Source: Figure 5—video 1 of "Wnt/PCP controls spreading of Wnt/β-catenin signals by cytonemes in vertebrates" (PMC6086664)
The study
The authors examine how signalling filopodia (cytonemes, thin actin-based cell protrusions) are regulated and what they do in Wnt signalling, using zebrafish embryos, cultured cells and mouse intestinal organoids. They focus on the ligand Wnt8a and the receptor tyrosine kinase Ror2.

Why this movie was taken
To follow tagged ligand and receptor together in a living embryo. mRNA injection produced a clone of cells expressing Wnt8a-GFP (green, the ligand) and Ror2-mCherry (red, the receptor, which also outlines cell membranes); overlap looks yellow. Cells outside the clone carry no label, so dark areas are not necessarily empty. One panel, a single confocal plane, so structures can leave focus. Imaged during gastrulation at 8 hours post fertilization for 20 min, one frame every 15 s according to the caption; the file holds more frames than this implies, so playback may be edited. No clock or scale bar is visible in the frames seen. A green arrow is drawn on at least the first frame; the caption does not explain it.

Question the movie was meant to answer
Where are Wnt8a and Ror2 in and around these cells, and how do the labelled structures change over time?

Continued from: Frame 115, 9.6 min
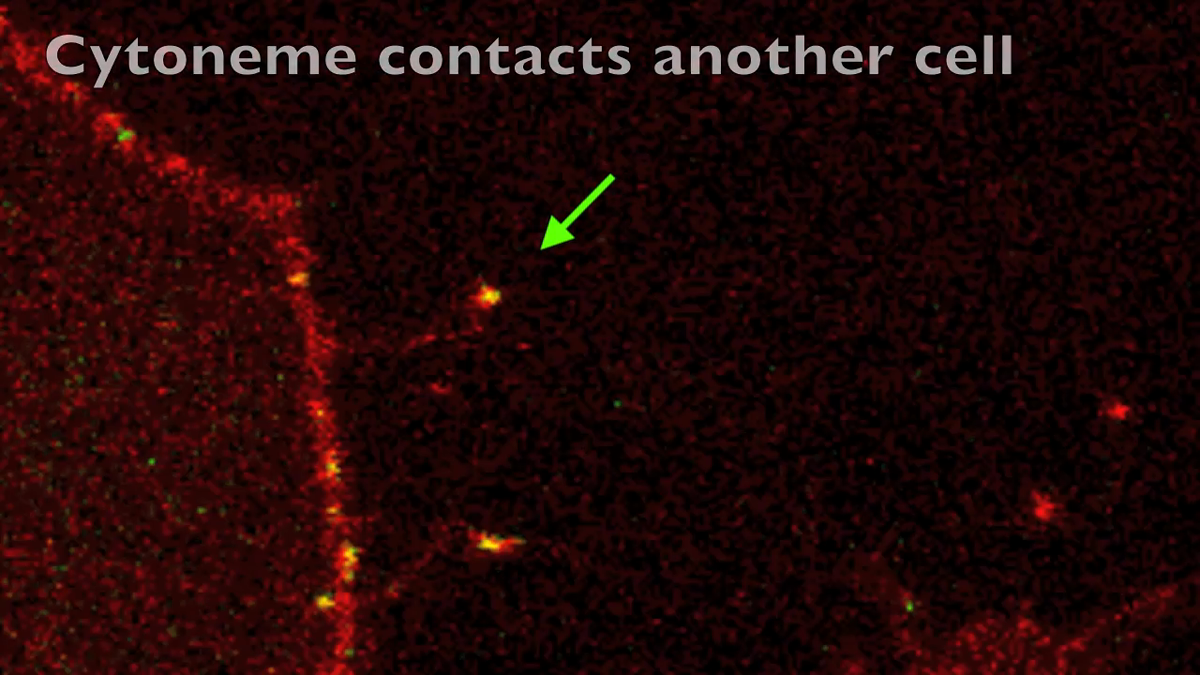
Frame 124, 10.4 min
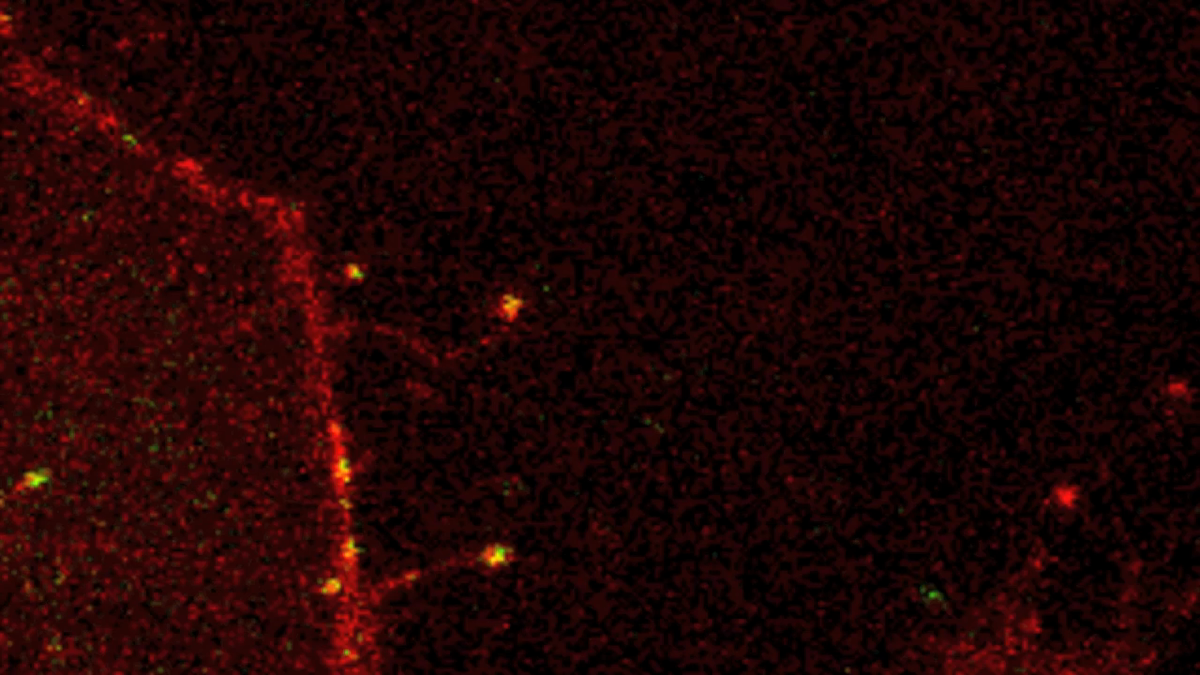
The source cell may be starting a third cytoneme, loaded with cargo from its interior. The double-positive punctum that reached the membrane near the corner now sits at the outer edge, then stands clear of it, while the nearby membrane shifts much less. It can be followed back image by image through the cytoplasm, so a trafficking vesicle may have brought Wnt8a and Ror2 to the very place where they leave the cell. Ror2 signalling might promote actin growth there, and in other zebrafish work Wnt8a puncta passed from the cell surface into filopodia (PMC3888416). No shaft is visible beneath it, so a released vesicle, or a punctum on a protrusion crossing above or below the cell, remains possible.

The corner cytoneme's label breaks up and then reappears as a nearly continuous, V-shaped shaft reaching the cluster, so the gap beside it was probably focus loss rather than early separation. Its tip edges outward despite the bend, suggesting added shaft length rather than retraction. Ligand and receptor stay together, with no visible delivery.

The second cytoneme straightens, and its cluster becomes compact at the visible end without clear extension. Deep in the source cell, a Wnt8a-rich punctum moves into view, probably a trafficking vesicle.

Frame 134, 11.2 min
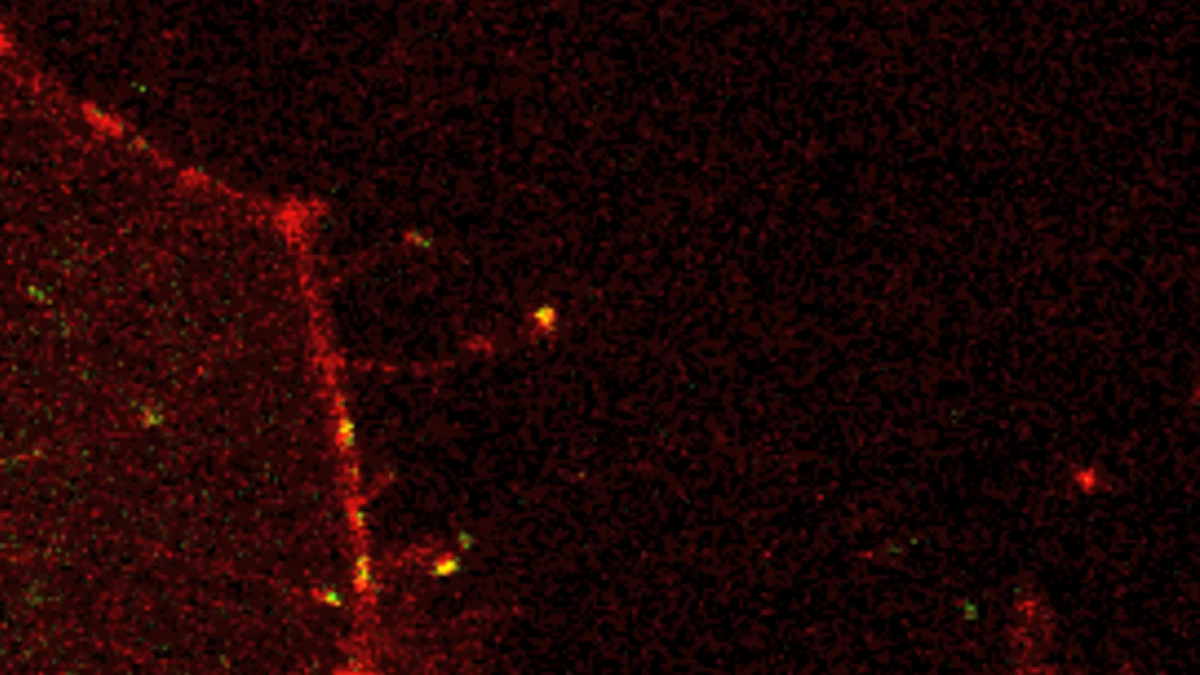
The source cell is extending its probable third cytoneme, as the newly separated Wnt8a-Ror2 cluster more than doubles its distance from the membrane before stalling. A very faint Ror2 strand now seems to lead toward it, which makes a released vesicle less likely. Fast tip growth would fit, though swinging into focus could contribute.

The second cytoneme's cluster first stretches, with Wnt8a toward its outer end, then splits. The main double-positive part retreats by over a third toward the cell, leaving a small Wnt8a-rich spot with little Ror2 near the former tip. This could be ligand left on a neighbour as the cytoneme retracts, but the spot then follows inward, suggesting that it is still attached, so delivery is not shown.

The corner shaft changes from a V to a shallow bow and its tip edges outward, so any contact is not rigidly fixed. The deep Wnt8a-rich punctum advances steadily toward the membrane, quickly and then more slowly, consistent with vesicle transport.

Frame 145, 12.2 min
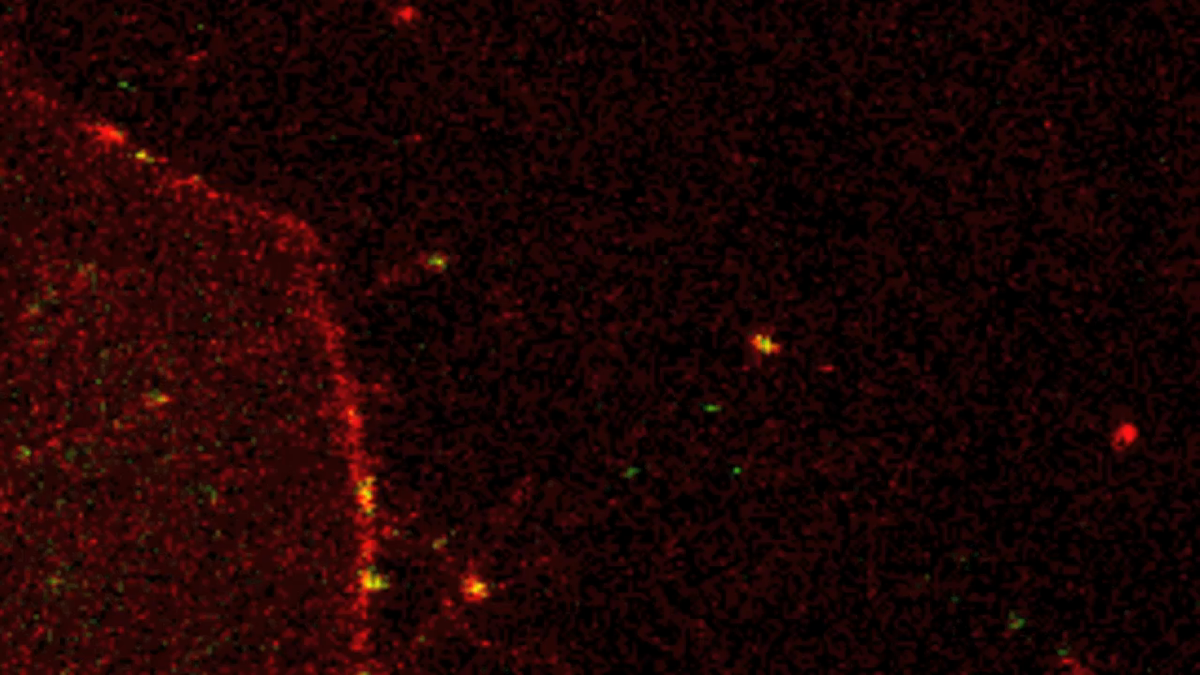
The source cell has probably lost its hold on the corner cytoneme's Wnt8a-Ror2 cluster. First the cluster advances on a thin, nearly straight Ror2-labelled shaft. The shaft then breaks into fragments while a smaller double-positive spot lags behind the main cluster. Finally the cluster jumps outward, ending almost twice as far from the membrane as it began, with no continuous shaft behind it. Severing of the tip and capture by the unlabelled neighbour would explain this, and would mean ligand and receptor leave together. Earlier gaps closed again, however, so focus loss remains possible, and uptake cannot be seen.

An internal double-positive punctum disappears beside a membrane patch that then looks larger. Wnt8a soon bulges from this patch toward the base of the second cytoneme, consistent with vesicle docking and cargo loading. That cytoneme arches through the small Wnt8a-rich spot, confirming that the spot was still attached rather than delivered.

The third cytoneme's cluster hardly extends, but a clearer Ror2 strand supports its attachment.

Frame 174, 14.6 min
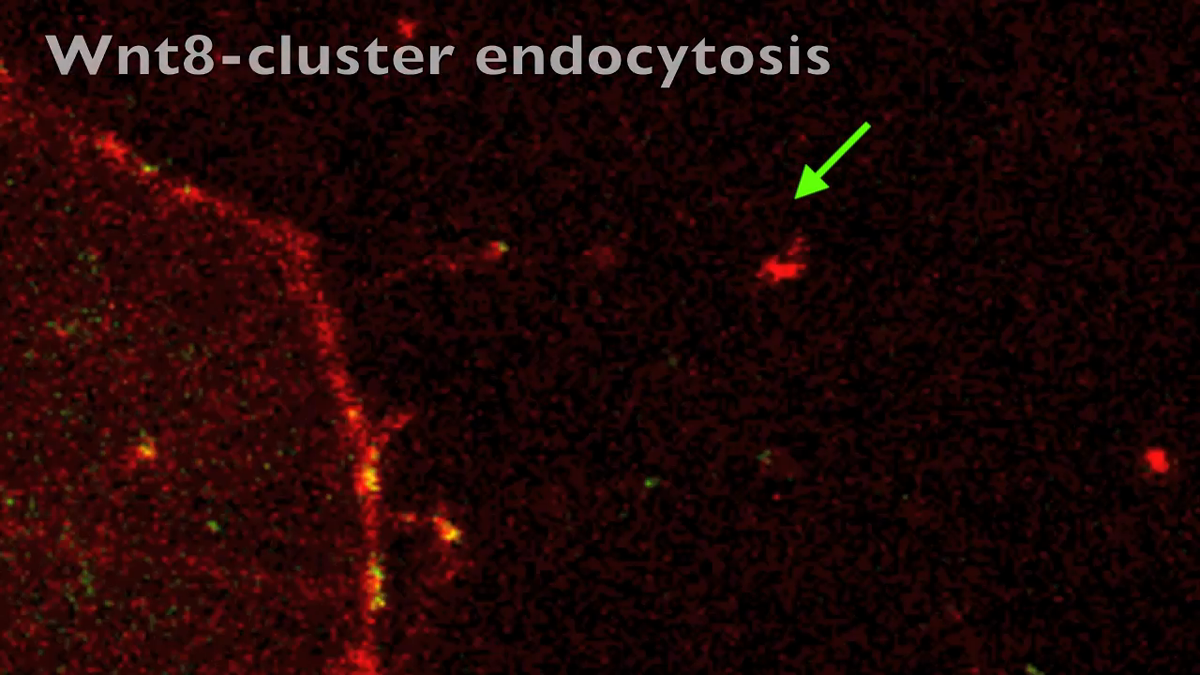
The unlabelled neighbour has probably taken up the cluster from the corner cytoneme. The authors label this "Wnt8-cluster endocytosis". The cluster first shifts sideways, staying about as far from the source cell, and no shaft reappears, which strengthens the case for severing. Much of the interval is a held image. Then, in a single step to the last image, Wnt8a drops to the level of the distant Ror2-only spots, while Ror2 stays just as bright and spreads into an irregular patch. Other clusters keep their Wnt8a, so this is not general loss of GFP signal, and simple focus loss should have dimmed Ror2 too. In an acidifying endosome, GFP would dim while acid-tolerant mCherry persisted. However, EGFP in other cells still glows at pH 6.0-6.5 (PMC4207750), so near-complete loss within one step, about 15 s, needs strong, fast acidification; ligand and receptor may instead have separated. The neighbour's membrane is unlabelled, so entry itself is unseen. The distant Ror2-only spots might be earlier transfers, but that is a guess.

The third cytoneme is now confirmed: its Wnt8a-bearing tip advances on a visible Ror2-labelled shaft. The second bends and its cluster pulls back toward the cell, while a short Ror2-labelled spike appears beside a Wnt8a-Ror2 membrane patch, perhaps another cytoneme starting.

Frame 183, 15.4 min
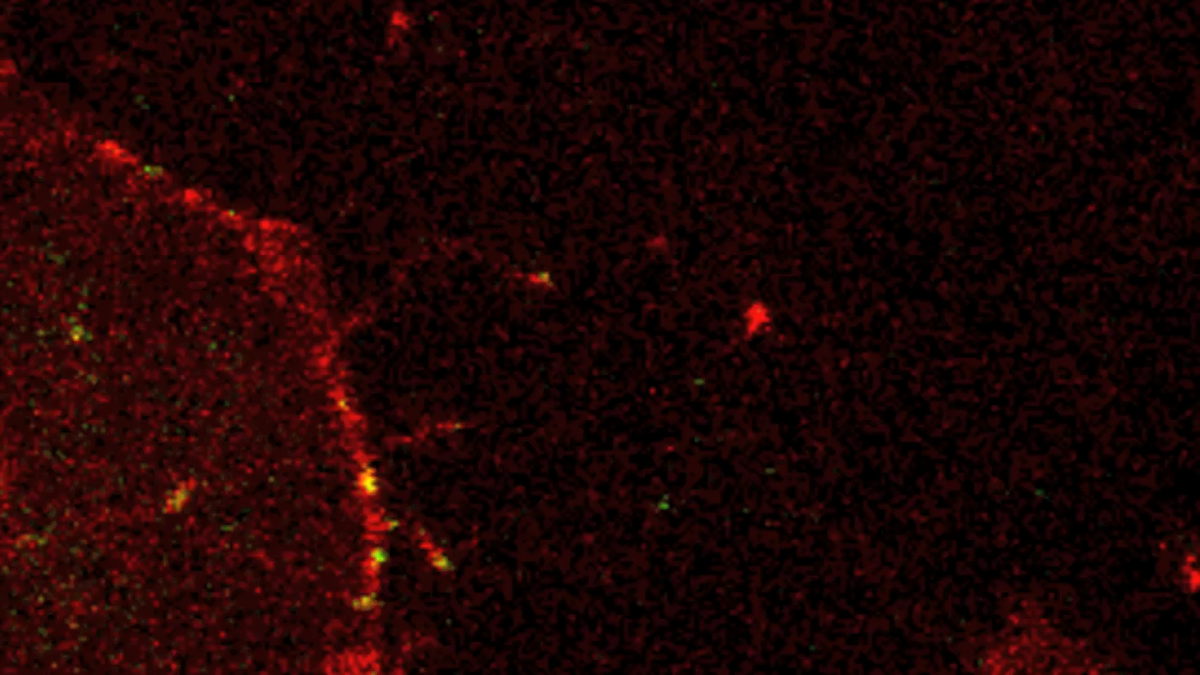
The unlabelled neighbour probably still holds the transferred cluster in an endosome. The irregular Ror2 patch rounds up, then shifts sideways without a shaft back to the source cell, and stays bright with no clear Wnt8a. Because Wnt8a remains undetectable in two successive new images, brief focus loss is now less likely. GFP dimming in an acidifying endosome fits, but ligand-receptor separation does too, and without a membrane or endosome marker neither is proven. The most distant Ror2 spot moves in the same direction, so neighbour movement may contribute.

Meanwhile the source cell keeps building cytonemes. The short spike swings, then roughly doubles in length into a thin Ror2-labelled shaft with no obvious Wnt8a cluster, suggesting that a protrusion can grow before loading much ligand. The third cytoneme arches, then advances its Wnt8a-bearing tip. The second straightens without lengthening clearly, its Wnt8a at the outer end. Beside its base, a Wnt8a-Ror2 membrane patch separates into two spots, while an internal double-positive punctum moves toward the membrane, consistent with continued cargo supply.

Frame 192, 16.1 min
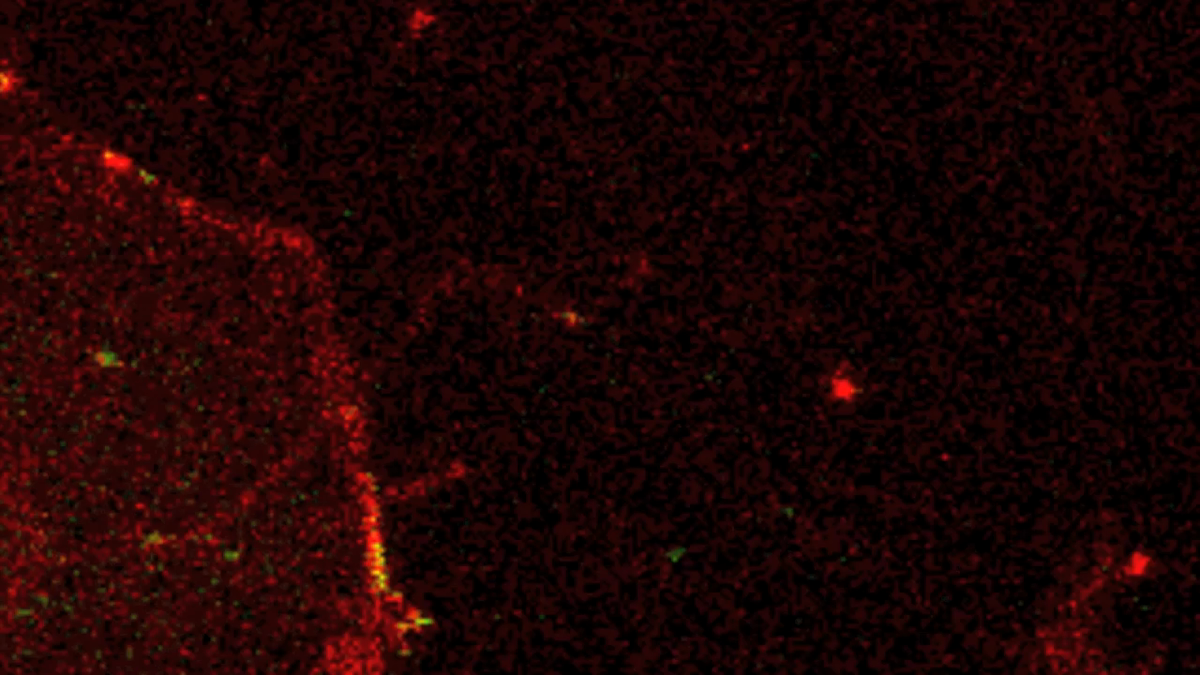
The source cell is pulling back its second cytoneme: the Wnt8a-Ror2 cluster at the tip steadily loses about half its distance from the membrane. Nearby membrane patches merge into a continuous double-positive band above its base, perhaps as cargo returns or new cargo is delivered. The Ror2-labelled spike beside this band swings without lengthening and still carries no clear Wnt8a, so nearby ligand alone does not load a protrusion.

The third cytoneme's cluster edges outward on an arched shaft. Faint Ror2 beyond it suggests the cluster may sit partway along, not at the tip.

The transferred Ror2 patch moves farther from the source cell, still without detectable Wnt8a, consistent with transport inside the unlabelled neighbour. The most distant Ror2 spot moves the opposite way, weakening shared neighbour movement. A Ror2 strand now joins that spot to the labelled neighbour, so it is probably that cell's protrusion, not an earlier transfer.

Inside the source cell, a double-positive compartment elongates beside a Wnt8a-rich punctum, possibly cargo sorting.

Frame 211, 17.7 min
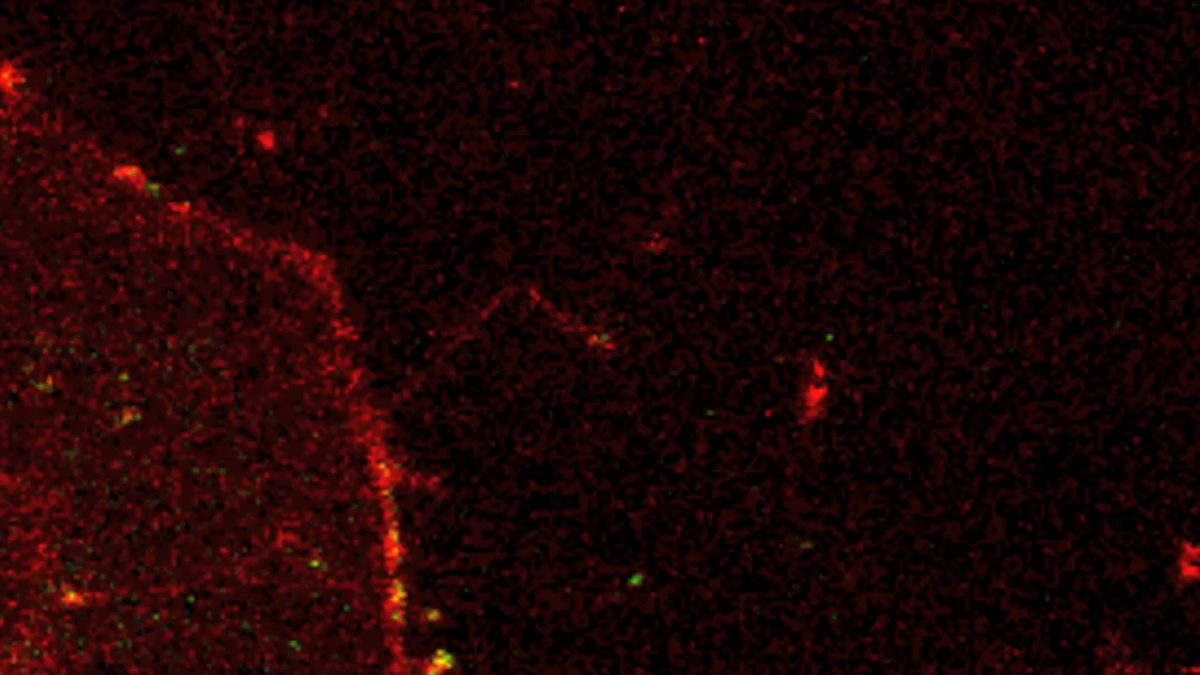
The transferred Ror2 patch probably remains inside the unlabelled neighbour, but its movement is not one-way transport. It jumps sideways, stays near its new position, then jumps back and stretches into two adjoining lobes. Motor-driven endosome movement, with tubulation or division at the end, would fit, as would motion during the scan. Wnt8a is still not detectable in it.

A separate Wnt8a spot lacking Ror2 persists outside the source cell. Its path leads back, with two brief gaps, to the tiny spot that left the source-cell membrane near 5 min. Some Wnt8a has therefore probably been released without detectable Ror2, perhaps onto a moving neighbour.

The Ror2-labelled spike abruptly loses about half its length, never having gained clear Wnt8a, so not every protrusion matures into a ligand carrier. The second cytoneme stops retracting and stays short, while another double-positive spot appears beyond it, swings out and returns. The membrane band beside it compacts, then breaks into spots.

The third cytoneme's arch sharpens into a kink without clear extension. Its cluster ends the visible shaft, weakening my mid-shaft reading. Another Ror2 spot steadily approaches the source cell, with no shaft to reveal its owner.

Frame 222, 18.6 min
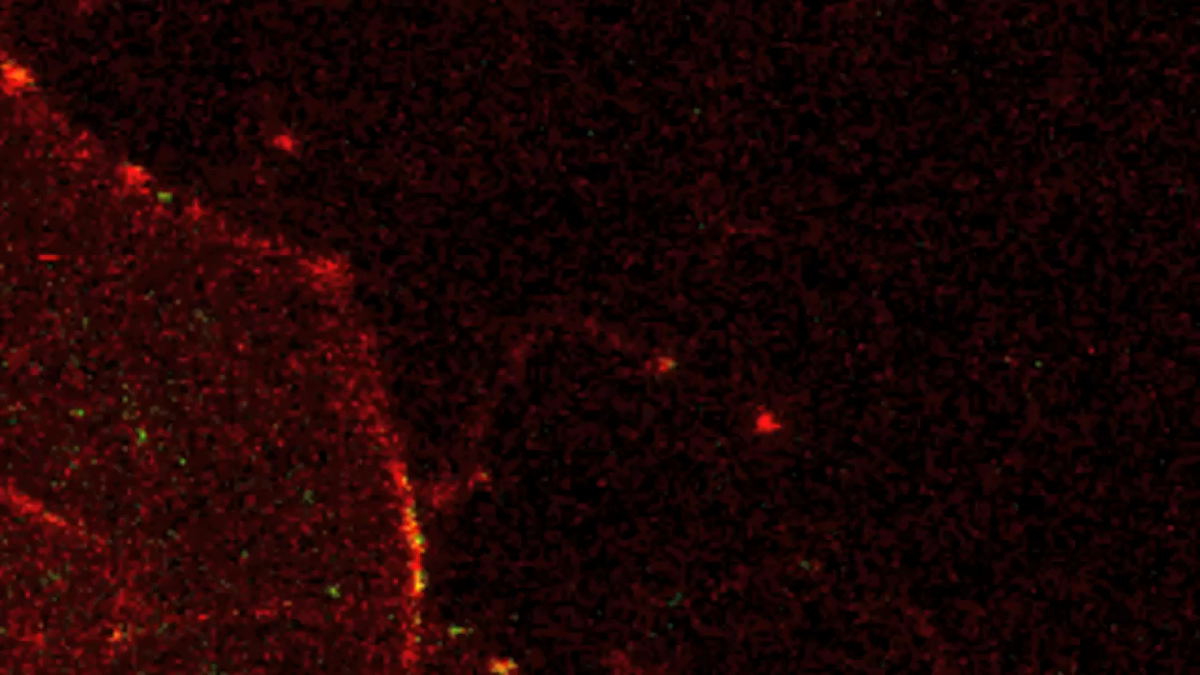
The third cytoneme is extending again: its Wnt8a-Ror2 tip ends about a fifth farther from the membrane, moving fastest at first, while the kinked shaft opens into a smooth arch. Actin-driven growth fits, but unbending could supply part of the advance. The lower shaft now seems to meet the lengthening Ror2-labelled spike beside the double-positive membrane band. They may share a base, or only overlap in this plane.

The second cytoneme's outer cluster roughly doubles its distance from the membrane, suggesting renewed extension from its short state, while Wnt8a-Ror2 spots beside it spread back into a band.

The transferred Ror2 patch swings outward, turns, then returns closer to the source cell and becomes compact, so the earlier lobes were probably temporary stretching rather than division. Wnt8a remains undetectable, and the approaching third cytoneme does not visibly touch it. The separate Wnt8a-only spot dims but stays detectable close to its earlier position, so it has more likely slipped partly out of focus than disappeared.

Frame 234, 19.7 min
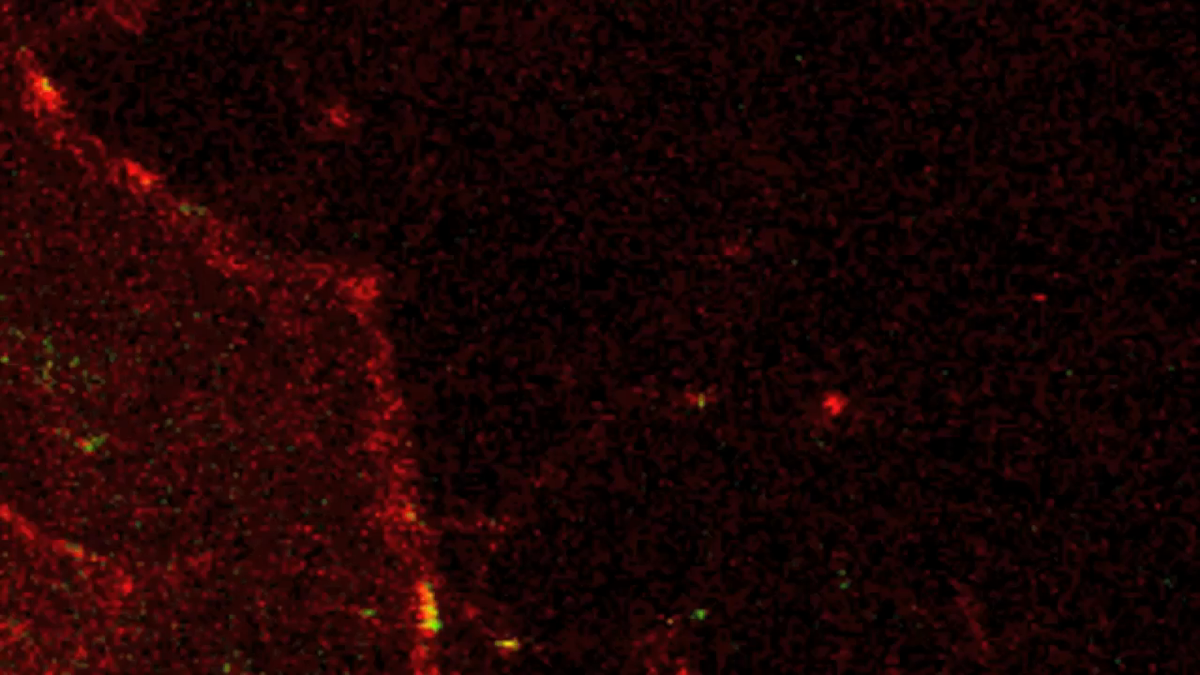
The third cytoneme stays attached to the source cell although its shaft dims. At first the arch is clear, and its lower end runs continuously into the Ror2-labelled spike. A few images ago the shaft met the membrane nearer the corner, so its base has probably slid along the membrane to the spike. The arch then flattens and its label weakens, yet a faint line can still be followed, with small gaps, from the membrane to the Wnt8a-Ror2 cluster, which edges outward. The cell edge blurs too, so focus loss explains the dimming better than severing. Straightening could supply the advance without much growth.

The transferred Ror2 patch swings closer to this tip, then moves away without visible contact and still without clear Wnt8a, consistent with back-and-forth endosome movement.

The double-positive membrane band condenses into one bright patch, consistent with local clustering. A faint Ror2 strand leads from it toward the second cytoneme, now seen as one compact Wnt8a-rich spot that retreats, then moves partly back outward. The Wnt8a-only spot brightens again outside the cell, so its dimming was probably focus loss. The Ror2 spot that had approached the source cell has moved away.

